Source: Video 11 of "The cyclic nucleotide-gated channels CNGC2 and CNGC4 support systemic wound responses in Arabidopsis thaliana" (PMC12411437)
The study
The authors crush a leaf or the main root of Arabidopsis seedlings with tweezers, follow calcium and defence gene expression in undamaged parts of the plant, and test whether members of the cyclic nucleotide-gated channel (CNGC) family play a role by comparing mutants with wild type.

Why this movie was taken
It is the wild-type (Col-0) reference for higher-magnification views of a single leaf after the main root is wounded; matching movies show mutants. The plant, about 2 weeks old and grown on gel medium, expresses the calcium sensor GCaMP3 throughout (green, brighter when calcium rises). Single panel, widefield fluorescence zoom microscope. One frame every 2 s; the printed clock runs 00:00 to 03:58 (min:s). Scale bar 500 µm. Brightness was increased linearly for display. The methods say recordings begin 1 min before wounding, but the moment of wounding is not marked in the two frames seen, and whether clock zero is that start is not stated. The methods mention that leaves can move slightly during recording.

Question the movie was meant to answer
Does calcium change in an undamaged leaf after the root is wounded, and if so, when and where in the leaf?

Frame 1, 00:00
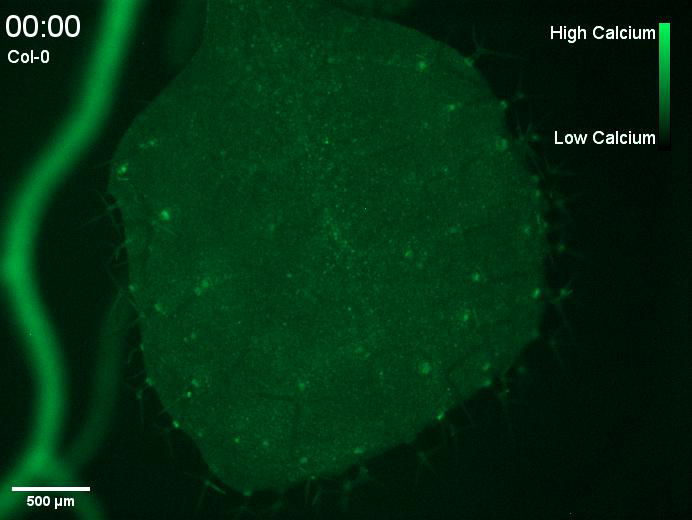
This is a rosette leaf of an Arabidopsis seedling, joined to the rest of the plant through its petiole, whose veins carry xylem and phloem continuous with the root. Its epidermis bears branched trichomes, and mesophyll fills the blade between the veins. Resting plant cells keep cytosolic calcium near 100 nM by pumping it into the vacuole, ER and cell wall, so opening channels lets it surge in. GCaMP3 brightens when it binds that calcium. In other work, wounding sends pressure changes and released solutes such as glutamate through the vasculature, opening glutamate receptor-like channels and raising calcium in distant veins. Crushing the root asks whether such a signal enters this untouched leaf, and the mutants ask whether CNGCs help.

The blade now looks at rest: its signal is low and fairly even, with no midrib or vein network standing out and no bright front at the petiole. The small bright points are mostly trichomes and their bases, probably reflecting sensor-rich cytoplasm or autofluorescence as much as calcium. The brighter, branching, out-of-focus organ beside the leaf is probably root; because GCaMP3 brightness also depends on sensor amount and tissue thickness, it does not show that calcium is higher there. One frame cannot tell whether the root has been crushed yet.

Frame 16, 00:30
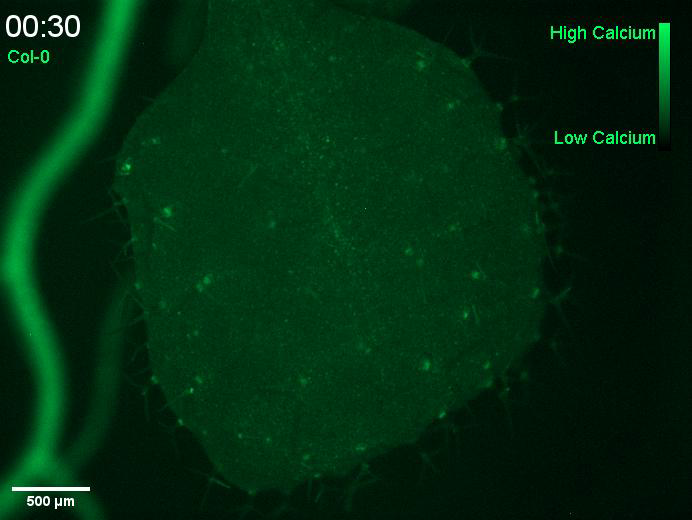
The leaf is still at calcium rest: over these 30 seconds neither the petiole end, the midrib nor the side veins light up, and its GCaMP3 signal falls evenly by roughly 10 to 20% above background. The root-like organ does not dim with it, so a fading lamp is an unlikely cause; cytosolic calcium may be settling after handling, or the slight tilt may play a part. The speckled line along the midrib was there from the start and does not strengthen or spread. Pumps therefore appear to be keeping cytosolic calcium low, and no root signal has visibly reached these cells. If recording did begin a minute before wounding at clock zero, the root is still intact and this is baseline; otherwise, a signal could still be on its way.

The blade shifts slowly, its margin beside the neighbouring organ drawing inward by roughly 30 µm while that organ stays put. This is probably a slight tilt or curl from growth, turgor or settling, and its gradual course gives no sign of a sudden wound-driven pressure change. Trichomes that fade or sharpen are probably changing focus as the blade tilts, rather than changing calcium.

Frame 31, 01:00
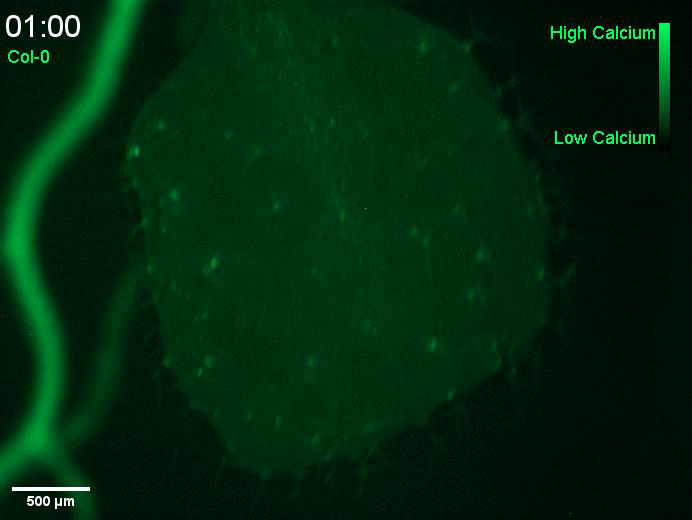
The leaf cells stay at calcium rest through 00:58, and then the plant is jolted, which probably marks the crushing of the root. Until then the blade drifts by only about 15 µm and its GCaMP3 signal stays low and even. Within the next two seconds, by 01:00, the blade jumps by about 110 µm toward its petiole end, and the neighbouring root-like organ moves a similar distance. Trichome bases are smeared along that direction, so tissue was still moving during the exposure. A pull passed along the plant by tweezers fits this better than growth or turgor. It also matches the stated one-minute baseline if the clock started with recording, and the companion root-wounding movies are jolted at the same clock time. The tool and the wound are not in view.

No calcium wave is evident yet. The faint streaks near the petiole and midrib follow the smear, and could equally come from lost focus. If this is the wounding, any signal still has to travel from root to leaf, so a quiet blade is expected at first.

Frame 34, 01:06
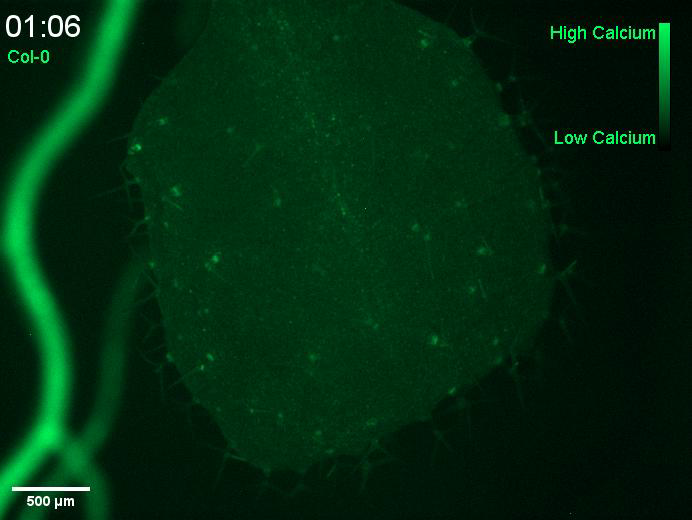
The organ beside the leaf, probably root, now raises its calcium while the leaf stays at rest. Its GCaMP3 signal changes little until 01:02. It rises first near the fork, by a fifth or more at 01:04, when the top is still unchanged, and by 01:06 the whole visible main axis is brighter. The plant is tugged again between 01:02 and 01:04, shifting the organ by about 80 µm and the blade by about 45 µm, so bending or thickness could add some light. But the organ stays blurred as it brightens and the leaf does not brighten with it, so a calcium rise is likelier. This strengthens the case that the jolt was the crushing. Root cells are probably opening channels in response to stretch, a pressure change or released solutes such as glutamate. The end nearest the fork leads the end nearest the petiole, more than 2 mm away, by about 2 seconds. That is roughly 1 mm/s, far too fast for diffusion alone, though it spans only one or two frames.

In the leaf, trichomes and midrib speckles sharpen as the tugging settles, but no vein brightens, so no signal has visibly entered the blade.

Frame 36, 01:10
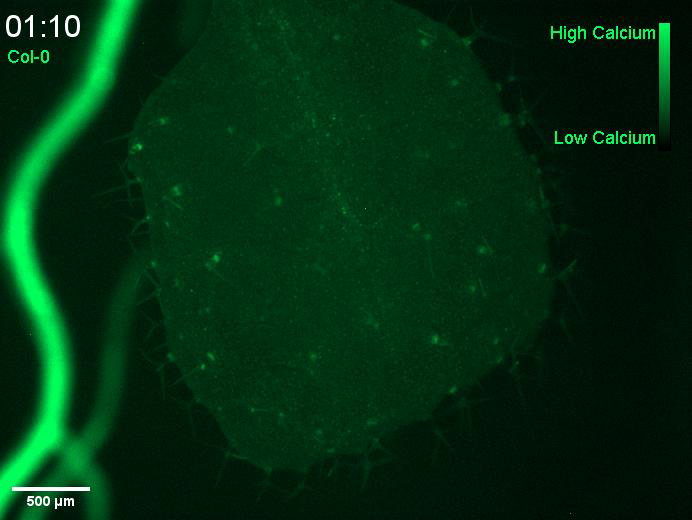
The main axis of the root-like organ is still raising its calcium, while the leaf stays at rest. Its GCaMP3 signal climbs at 01:08 and again at 01:10, strongest through the middle and lower axis and into the fork that continues it. The organ now holds still as it brightens, so bending or thickness is a weaker explanation than before. The thinner branch running from the fork toward the leaf stays dim along most of its length, which argues against a change in illumination. Only its end nearest the fork is slightly brighter, perhaps the start of a response there, or stray light from the bright axis.

Calcium influx, and perhaps release from internal stores, is probably still outpacing the pumps some 10 seconds after the jolt. The brightest stretches approach the display limit, so the peak may be hidden.

In the blade, the midrib speckles look slightly clearer near the petiole, but no continuous vein brightens or spreads, so refocusing remains likelier than an arriving signal.

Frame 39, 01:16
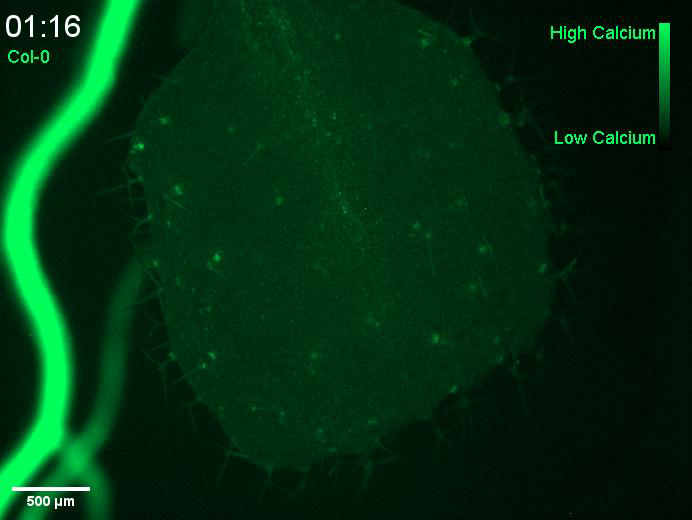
The calcium rise now fills the whole visible main axis of the root-like organ, and the midrib gives its first faint response. The upper axis, which lagged by a few seconds, brightens step by step until 01:16, when nearly its full length is at the display limit. Since the stretch nearest the fork rose first, the response probably spreads along the axis toward the rosette, with some cells along the way slower than others. The thin branch is brightening too, first near the fork and by about 01:14 at its far end beside the leaf. That is roughly 0.1 mm/s, much slower than the main axis, and it remains far dimmer.

In the leaf, the speckled line along the midrib brightens by 01:16 in the half millimetre nearest the petiole, and hardly at all beyond it. Nearby trichomes change little in sharpness, so refocusing explains this less well than before. Cells along the vein are possibly beginning to admit calcium as a vascular signal arrives, about 16 seconds after the jolt. The gain is small, though, and neither the side veins nor the mesophyll brighten, so it needs to grow or spread before it counts as a wave.

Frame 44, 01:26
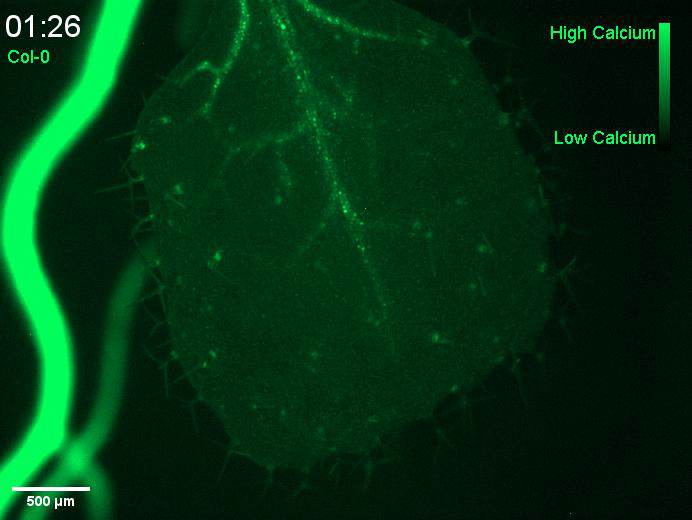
The leaf is now carrying a calcium wave, which moves out of the petiole and through its veins and confirms that the faint midrib signal at 01:16 was a real response. The midrib strengthens steadily from 01:18. By 01:20 to 01:22 the two basal side veins light up from the petiole end outward, and by 01:26 the midrib signal has advanced into the distal half and branches leave it on both sides. The midrib front averages roughly 0.2 mm/s and the side-vein fronts 0.1 to 0.2 mm/s, too fast for calcium diffusion alone. The blade and its trichomes hold nearly still, so refocusing is ruled out.

Cells along the veins are probably opening channels in turn as pressure or a solute such as glutamate passes through the vasculature. In other work, vascular calcium waves travel at about 0.1 to 0.5 mm/s, as fast as a dye carried by bulk flow [PMC9586480], and GLR3.3 and GLR3.6 sit in sieve elements and xylem-contact cells [PMC10975207]. The beaded pattern suggests that cells respond unequally or differ in visible cytoplasm. Mesophyll between the veins stays near rest, so the signal remains largely vascular. The main root-like axis remains at the display limit, while its thin branch has roughly doubled in brightness.

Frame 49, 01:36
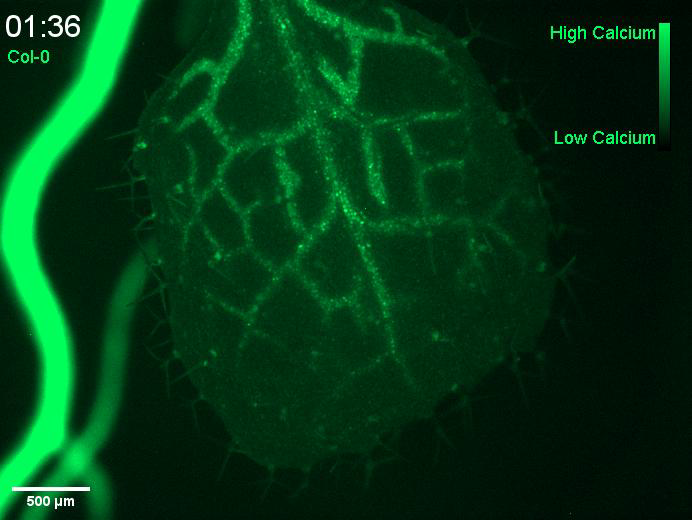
The calcium wave has spread from the main veins into the finer network, so the signal now follows much of the leaf's plumbing. From 01:28 the side veins brighten outward from the midrib, then their cross-links, and by 01:36 closed loops and blind-ending veinlets are lit across the basal and middle blade, slightly earlier on the side facing the root-like organ. Side veins advance at roughly 0.1 mm/s and the midrib tip at about 0.08 mm/s, slower than the wave's entry along the basal midrib.

Veins lit first also strengthen and broaden, some to nearly 100 µm. That is probably wider than the conducting strand, so bundle-sheath or neighbouring mesophyll cells may be joining in, though widefield blur adds width. The islands between veins and the distal margin remain near rest, which suggests the signal is delivered by veins and leaves them only slowly. The midrib nearest the petiole has stopped rising and holds a plateau, slightly less beaded than before, so influx and pumping there may now be about balanced.

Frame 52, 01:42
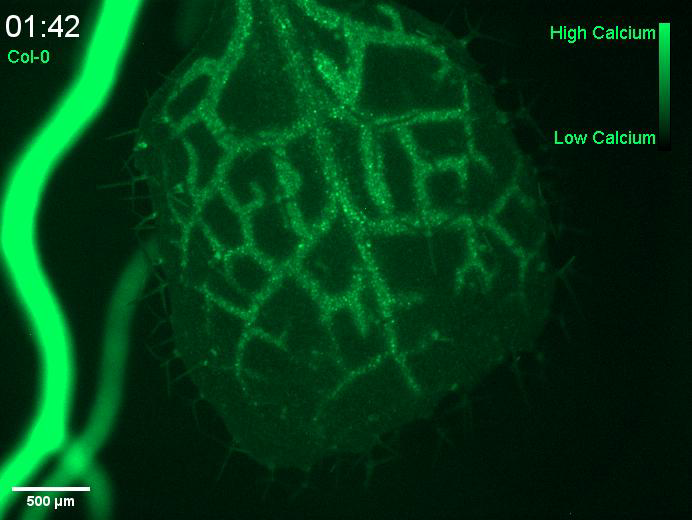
The calcium wave now reaches most of the leaf's vein network and is recruiting cells beside the veins. Toward the margin away from the root-like organ, the cross-links and veinlets that lagged light up between 01:38 and 01:42, closing loops. A distal side vein lights along roughly another 0.3 mm, about 0.05 mm/s, while the visible midrib tip mostly brightens in place.

Established veins widen by a few tens of µm, most of them with an evenly bright middle. A few side veins, including one leaving the midrib in the basal half, show a thin darker line with bright tissue on both sides. That line may be the deeper or less visible strand itself, so bundle-sheath or adjoining mesophyll cells are probably raising calcium around it. A solute leaking from the veins, or cell-to-cell relay, could drive this slower sideways spread. Island centres and the distal margin stay near rest.

The basal side veins have stopped rising, and the midrib near the petiole holds its plateau. Neither has clearly begun to clear calcium.

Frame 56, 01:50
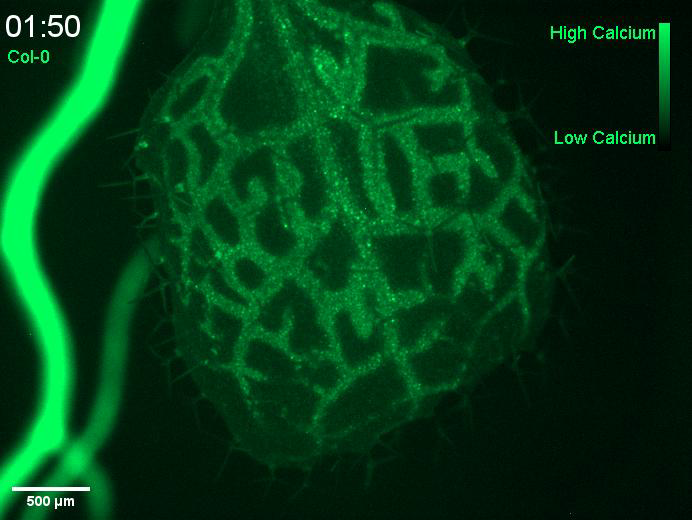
The calcium wave has two speeds now: it still runs along the last distal veins, but most of its growth is sideways into tissue beside veins already lit. Distal cross-links and blind-ending veinlets brighten from 01:44, and near the midrib tip the signal turns along the margin for roughly another 0.3 mm, about 0.03 to 0.04 mm/s. By 01:50 faint arcs there join into loops, so the distal network is responding later than the base.

Many veins gain some 20 to 30 µm on each flank, only about 3 µm/s, and the islands between them shrink. That is roughly one mesophyll cell deep, which strengthens the case that neighbouring cells are joining in. A small solute such as glutamate diffusing through the cell walls could cover that distance, though cell-to-cell relay also fits. Island centres stay near rest.

Several basal veins look slightly duller while their flanks fill, possibly as pumps begin clearing calcium where the wave arrived first.

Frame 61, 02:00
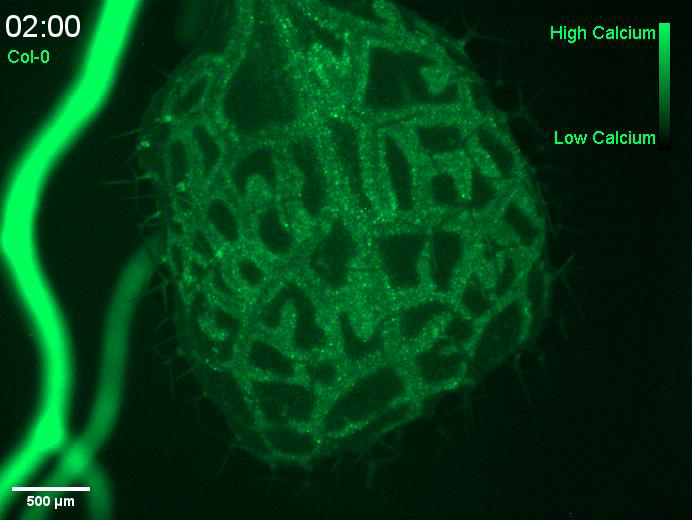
The calcium wave has now reached the leaf tip and closed most of the distal network, about a minute after the jolt. Veinlets along the tip margin strengthen from 01:52 and join into loops by 02:00, while distal veins broaden and become as wide as those lit earlier. A thin vein crossing a mid-blade island, until now only a faint line, strengthens and broadens late, from about 01:50, splitting the island in two although its neighbours had filled in well before. The response therefore depends on more than distance from the petiole; probably this veinlet carries or releases less signal.

Mesophyll beside the veins keeps joining, so many distal and middle islands shrink. The large basal islands barely shrink, suggesting that sideways spread is slowing there, perhaps as a leaking solute dilutes or is taken up.

Basal side veins are duller and less beaded than at 01:50, having lost about a third of their peak rise with little movement. This strengthens the case that pumps are clearing calcium at the base while the tip is still rising. The midrib near the petiole does not join in: it holds its signal.

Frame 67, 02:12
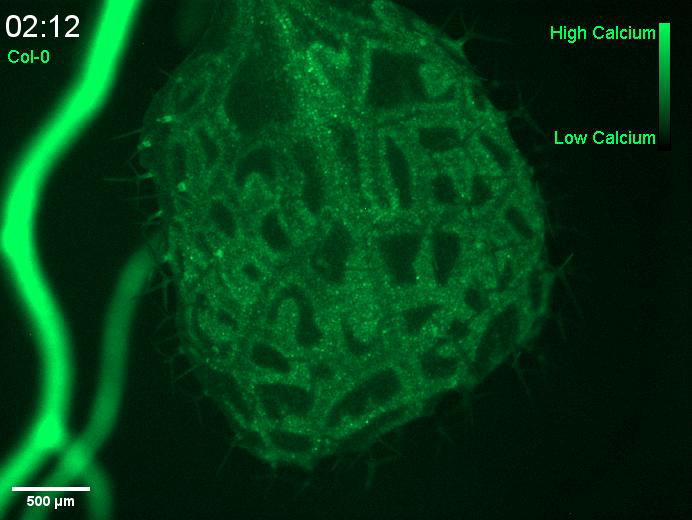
The calcium wave is moving from delivery into recovery: cells along the veins are clearing calcium while mesophyll beside them is still gaining it. From about 02:04, veins across the base, middle and side facing the root-like organ dull progressively. By 02:12 several run as darker lanes between brighter flanks, even though the blade barely moves. Calcium pumps and exchangers are probably now outpacing a falling influx there; loss of the arriving signal or channel closure could both contribute. The first-lit distal veins dim too, but tissue at the tip margin is still rising.

Islands keep shrinking, mainly in the distal half, where veins gain roughly 20 µm per side in 12 seconds; in the base and middle the gain is under 10 µm. That is about 0.6 to 1.6 µm/s, slower than before, as expected if a leaking solute is diluting. Several island centres remain near rest, so the response has not become leaf-wide.

A beaded line at the petiole end of the midrib stands out again because its surroundings dim while it holds steady, so no renewed rise is needed to explain it.

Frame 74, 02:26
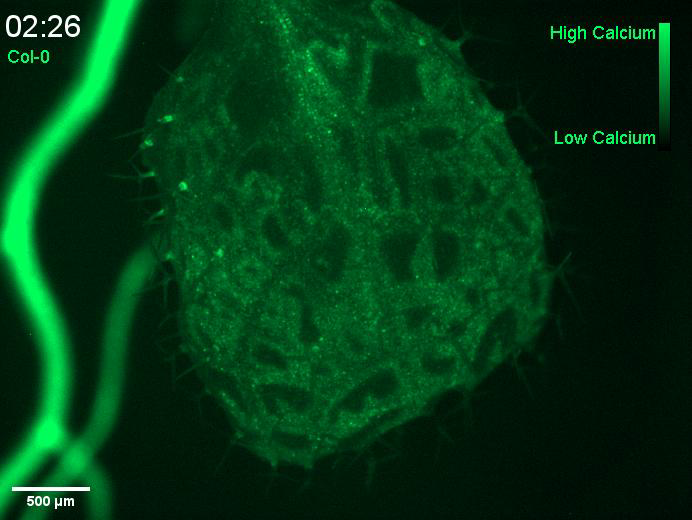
The leaf is now mostly in recovery: calcium falls across the vein network and much of the tissue that joined in later, while a few mesophyll cells are still being recruited. The GCaMP3 signal dims gradually, most clearly in the base and middle on the side facing the root-like organ, where the vein outlines fade into their surroundings. Flanks that outshone the vein cores at 02:12 are dimming too, so later responders also appear to be clearing calcium, probably as influx wanes and pumps and exchangers catch up.

Smaller distal islands still shrink or fill, and one near the tip gains a ragged edge from about 02:20. That suggests cells joining unevenly, by local solute levels or cell-to-cell relay. The large basal islands stay near rest, so sideways spread has largely stalled there. The beaded midrib near the petiole holds its signal while its surroundings dim, favouring slower clearance over a second rise.

A different cell type now responds: several trichome bases along the margin facing the root-like organ begin to brighten, one of them severalfold, while the mesophyll around them falls. Their socket or basal cells are probably admitting calcium late. The root-like axis also begins to recover, its lower part dropping below the display limit while its bend stays there.

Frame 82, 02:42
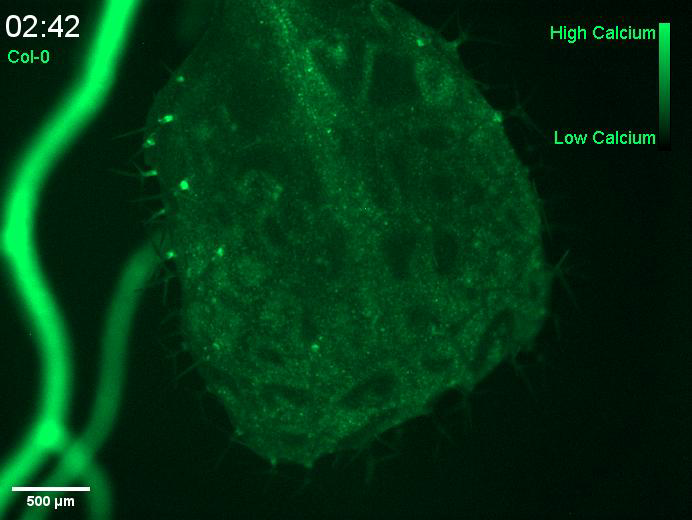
Recovery now dominates the leaf: calcium falls steadily from 02:28 to 02:42, in the veins and the mesophyll that joined later. The islands lose contrast mainly because the responding tissue around them dims toward their level, so their fading does not mean that new cells are being recruited. Pumps and exchangers are probably returning calcium to the vacuole, ER and cell wall as channel influx declines. The root-like axis is recovering too, slowly, with its bend still at the display limit.

Clearance is uneven. The basal half facing the root-like organ is nearest rest, while the tip keeps more signal, broadly matching the order of arrival. The midrib near the petiole breaks that order by staying bright and beaded, as do a few patches beside veins. Those cells may still be admitting calcium or clearing it slowly.

Trichome bases run against the trend: several along the margin facing the root-like organ, and others on the far margin and in the blade, are now two to four times brighter against their surroundings than before the wave. Their total light rises as well as their sharpness, and neighbouring points rise at different moments, so a late calcium rise in trichome or socket cells fits better than refocusing. In other work, trichome bases raise calcium when the trichome is flicked [PMC8904797]; whether the vein signal or bending triggers them here is unknown.

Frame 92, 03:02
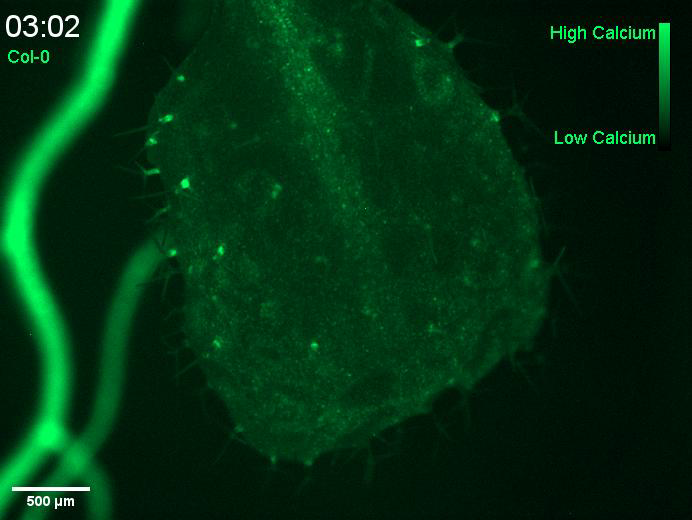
Calcium in the leaf is nearing rest about two minutes after the jolt: the GCaMP3 signal falls across the blade, quickest until about 02:52 and more slowly after that. The slowing fits pumps and exchangers removing less as cytosolic calcium approaches its resting level, with little new influx. Most islands have merged into their surroundings because responding tissue has dimmed to meet them, so the mesophyll there shows no second wave.

The tip, reached last, is still slightly brighter than the base and middle, and is clearing too. The midrib now stands out as a beaded band from the petiole into mid-blade. It mostly outlasts its surroundings rather than brightening, which again favours slow clearance or lingering influx over a second rise.

The trichome bases follow their own course. Several along the margin facing the root-like organ peak between about 02:42 and 03:02 and then start to dim, while others there and toward the tip keep rising or hold. That lack of synchrony supports separate, late calcium rises in individual trichome or socket cells, without a visible wave spreading into the cells around them. The root-like axis keeps dimming, so it too is in slow recovery; only its bend remains at the display limit.

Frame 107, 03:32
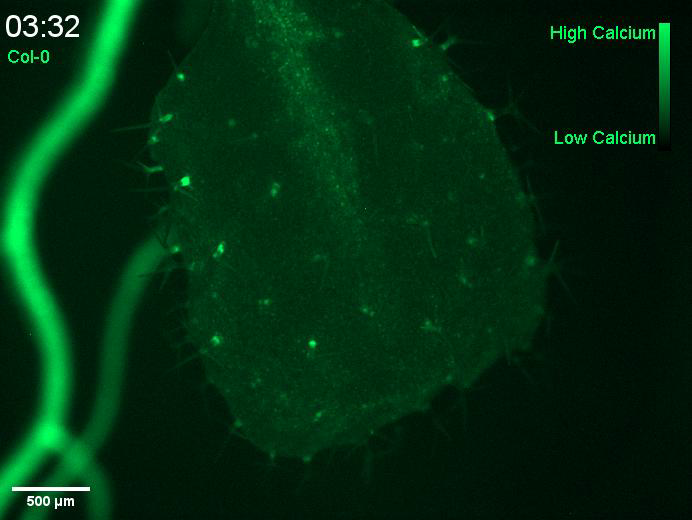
Calcium in the leaf has almost settled back to rest. Between 03:02 and 03:32 the GCaMP3 signal keeps falling slowly, and the last responding tissue, at the tip and along the margin away from the root-like organ, fades into an even, low blade. No vein relights and no new front enters, so the root wound has produced one visible wave here, rather than repeated ones. The midrib remains the exception. Its beaded band weakens, mainly toward mid-blade, yet outlasts everything around it, consistent with slow clearance or lingering influx. Some trichome bases are fading as well, while a few stay several times brighter than at the start.

The root-like organ continues its recovery: the whole axis is dimmer, and even the bend has come off the display limit. It still shines well above its resting level, and its thin branch is fading too. Slower recovery than in the leaf would fit stronger or longer influx nearer the wound, though the clipped peak prevents a proper comparison.

The tip and the margin away from that organ draw inward by about 25 to 30 µm, and the facing margin by less than 10 µm, probably through slight curling or a small turgor loss.

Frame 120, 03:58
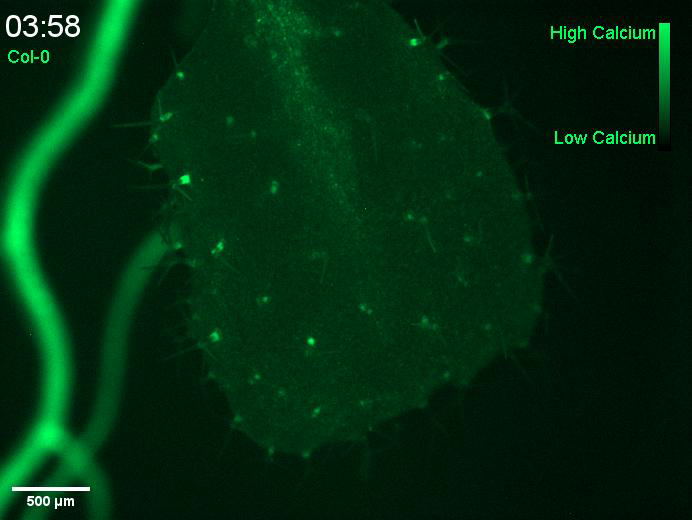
Most of the leaf has returned to calcium rest, about three minutes after the jolt. From 03:32 to 03:58 the remaining glow along the tip margin fades into an even, low blade, and no vein or mesophyll patch rises again. The midrib is the exception: its beaded band dims only slightly, and near the petiole it is still about half again as bright as before the wave. It was not that bright at rest, so extra sensor-bearing cytoplasm alone does not explain it. Slow clearance is likely, though curling that thickens or refocuses the tissue could add. Most raised trichome bases are fading, with a few still strongly lit.

The root-like axis dims a little more along its whole length, its bend staying brightest, but remains well above its resting level, supporting a slow recovery there.

The tip and the margin away from that organ draw inward by another 15 to 30 µm, gradually, as with slow curling or turgor loss. Similar drift preceded the jolt, so it need not be a wound response.

The undamaged leaf therefore made one transient vein-borne response, spreading from petiole and midrib through the veins into neighbouring mesophyll, followed by separate late rises in trichome bases. Whether CNGCs carry that influx needs the mutant movies.

